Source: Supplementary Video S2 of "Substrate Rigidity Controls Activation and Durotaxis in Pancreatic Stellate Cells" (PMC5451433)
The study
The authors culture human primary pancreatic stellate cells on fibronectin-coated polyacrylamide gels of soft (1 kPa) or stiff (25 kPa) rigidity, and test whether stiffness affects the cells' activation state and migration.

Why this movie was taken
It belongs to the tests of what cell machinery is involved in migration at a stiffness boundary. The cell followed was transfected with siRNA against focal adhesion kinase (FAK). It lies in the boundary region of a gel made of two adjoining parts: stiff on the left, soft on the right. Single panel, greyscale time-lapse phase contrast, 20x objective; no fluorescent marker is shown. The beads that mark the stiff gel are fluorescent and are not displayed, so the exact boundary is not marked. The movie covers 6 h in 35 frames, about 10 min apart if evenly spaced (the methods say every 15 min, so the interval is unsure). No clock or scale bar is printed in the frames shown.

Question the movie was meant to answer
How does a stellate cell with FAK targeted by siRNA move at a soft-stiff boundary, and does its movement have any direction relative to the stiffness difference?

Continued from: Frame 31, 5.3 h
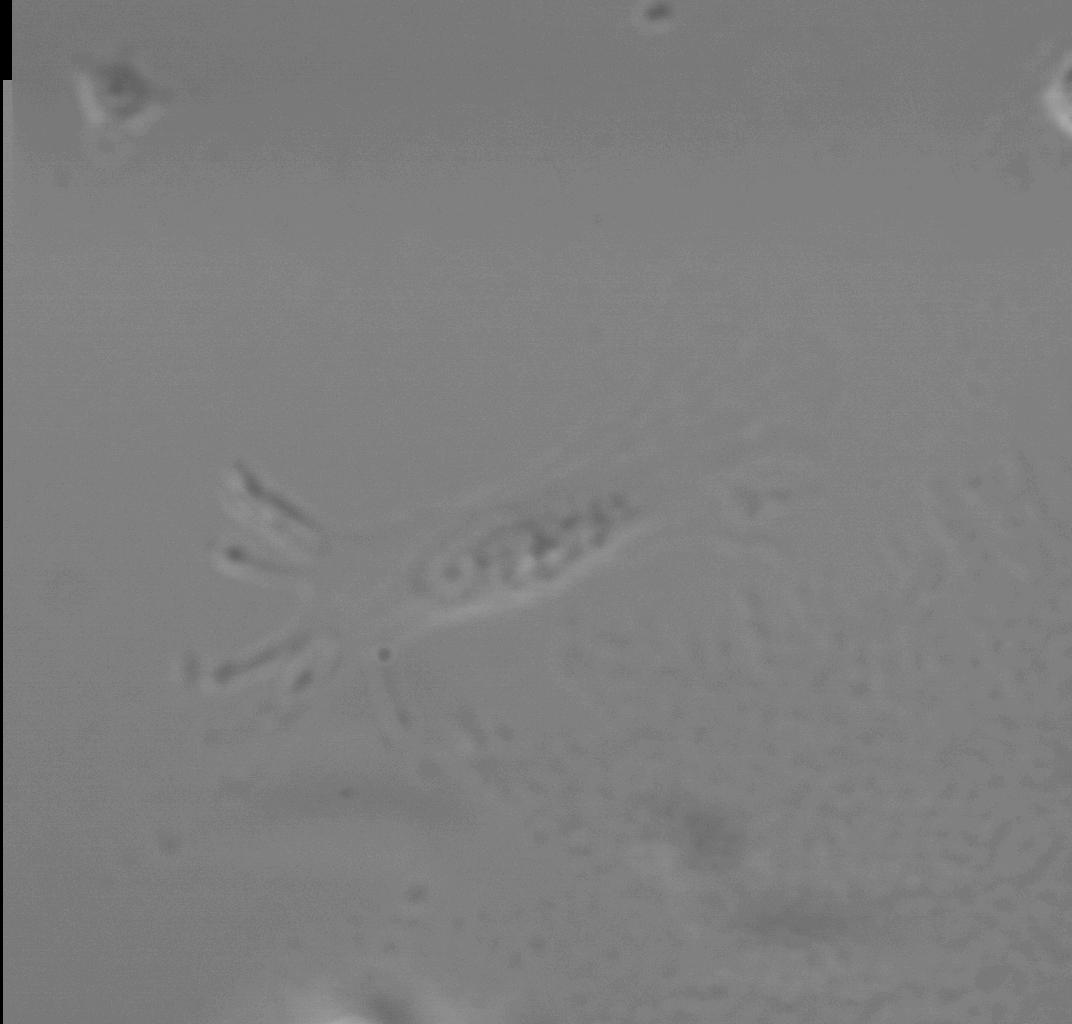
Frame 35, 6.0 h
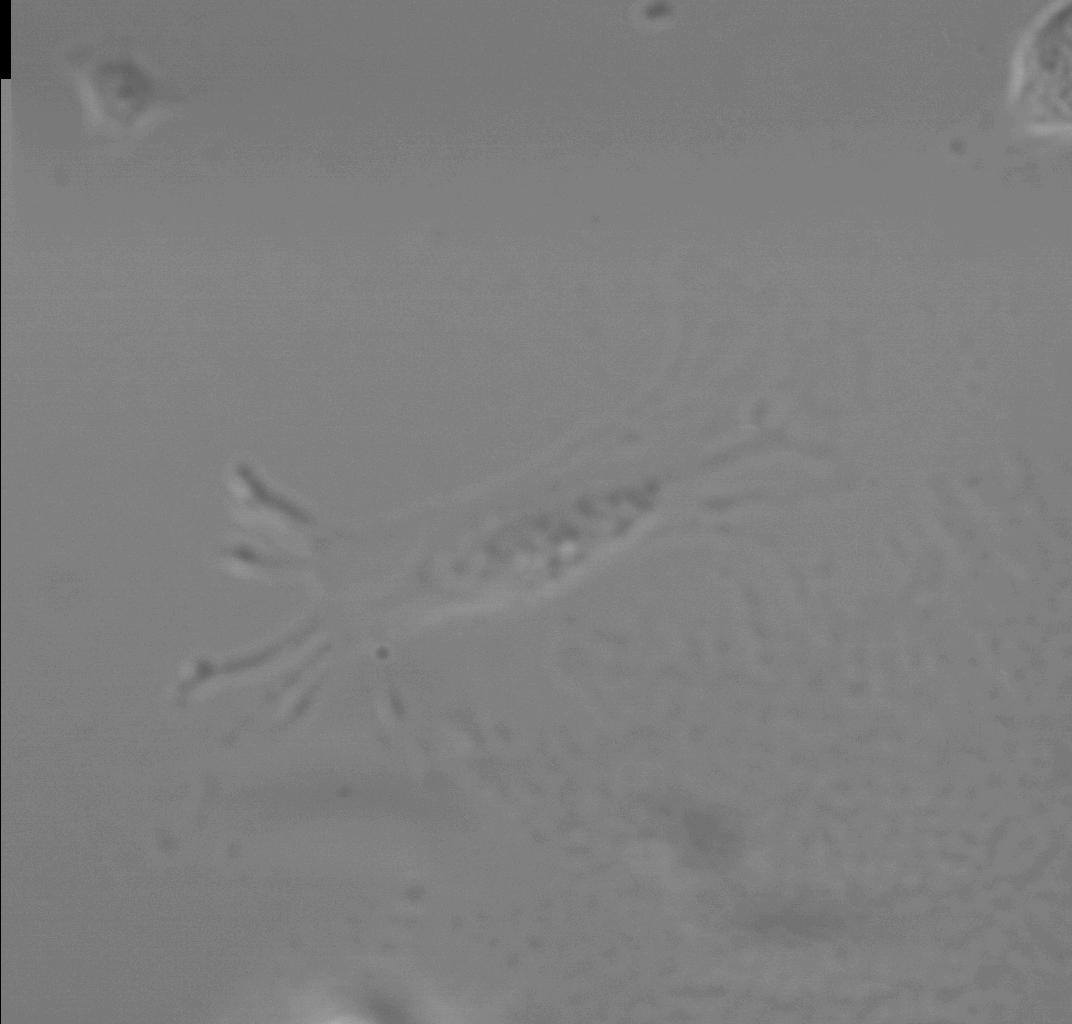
The stellate cell ends the movie still stretched between its two sides, with its soft-facing end flaring into a broad, thin fan that carries distinct processes. From 5.5 to 5.8 h the faint folds there resolved into an upper process, forked at its tip by 6.0 h, and a shorter one below it. This supports real protrusion, probably actin-driven. The fine arcs bounding the fan run on from the cell's own flanks, and the textured surface next to them did not visibly shift, so a thin lamella with folds is likelier than gel wrinkling, which is not excluded. The granular body slid slightly toward the soft side and grew thinner.

On the stiff side, the upper spikes barely moved, so they probably still grip. A long lower one linked up with a spot beyond its tip and stayed extended, and the shorter ones straightened into streaks as if pulled taut.

So after FAK siRNA this cell protruded, contracted and once released its tail, but showed no sustained travel toward either stiffness. The stellate cell in the study's movie of durotaxis travelled nearly four body lengths toward the stiff side in 6 h. That contrast fits a role for FAK in choosing and keeping one front, but one cell of each kind cannot prove it.

The upper soft-margin neighbour advanced into view, mainly after 5.6 h.

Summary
The stellate cell grips fibronectin through integrins, extends by actin polymerisation and pulls with myosin; adhesions that hold or give way probably decide which end gains ground. FAK normally helps adhesions turn over and sense resistance. After FAK siRNA, this cell stayed active but kept changing the favoured end.

It began widely spread, with ruffles on both sides, then steadily withdrew its stiff-facing lamella (0.0–1.2 h) and compacted slightly toward the soft side. By 1.6 h it was protruding at both ends. A broad lamella then grew toward the stiff side (1.9–2.5 h), and the soft-facing tail released. The body became a teardrop at 2.6 h and compact by 2.8 h, about a quarter of a body length on the stiff side of its start: its one clear step. It then flattened and drifted back by 3.5 h. The front thinned into separate spikes by 4.4 h, while a thin soft-facing extension grew from about 4.8 h. At 6.0 h the cell was stretched between stiff-side spikes and a soft-side fan with forked processes.

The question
The movie answers partly. This cell protruded, contracted and released a tail, but showed no sustained travel toward either stiffness. It shifted toward soft (0.0 to 1.1 h), stepped toward stiff (by 2.8 h), then stretched toward soft (4.4 to 6.0 h). The granular body's centre ended about a third of its original length toward the soft side, but its stiff-facing end was near where it began, so this is mostly elongation. Durotaxis is not seen. In the study's movie of durotaxis (Video S1), a stellate cell travelled nearly four body lengths toward stiff in 6 h, leaving fragments behind. The contrast fits a need for FAK, as does impaired fibroblast durotaxis when FAK–paxillin binding is blocked (PMC12431851). One cell of each kind, an unmarked boundary and unmeasured FAK mean that the lack of direction cannot be attributed to FAK loss from these movies alone. The uncertain frame interval limits speeds, not the order of events.

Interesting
First, the upper stiff-side spikes kept nearly the same reach from about 3.5 to 6.0 h while the body stretched away. They could be retraction fibres held by slowly dissolving adhesions, as reduced FAK might cause. Persistence is clear; the cause is a guess. Image fluorescent paxillin and actin in control and FAK-depleted cells, and measure adhesion lifetimes.

Second, the favoured end reversed repeatedly, and the tail released only after the opposite front was extended. FAK-depleted Rat2 fibroblasts form two protruding ends and no stable rear (PMC7463699), which would explain a cell that cannot commit. Protrusion at one end may also load adhesions at the other until they fail. Moderate confidence in the order, low in the mechanism. Combine traction microscopy with partial myosin inhibition or laser cutting of one end.

Third, the fine arcs around the soft-facing end at 6.0 h are likelier a thin lamella than wrinkled gel, because they continue the cell's flanks and the texture beside them did not shift; low to moderate confidence. One particle beside the cell did creep toward the soft side by about 7% of the body's original length while three farther off stayed put, so the cell may pull the gel locally or slide the particle. Membrane labelling with embedded beads would separate these, and detaching the cell should relax true gel deformation.

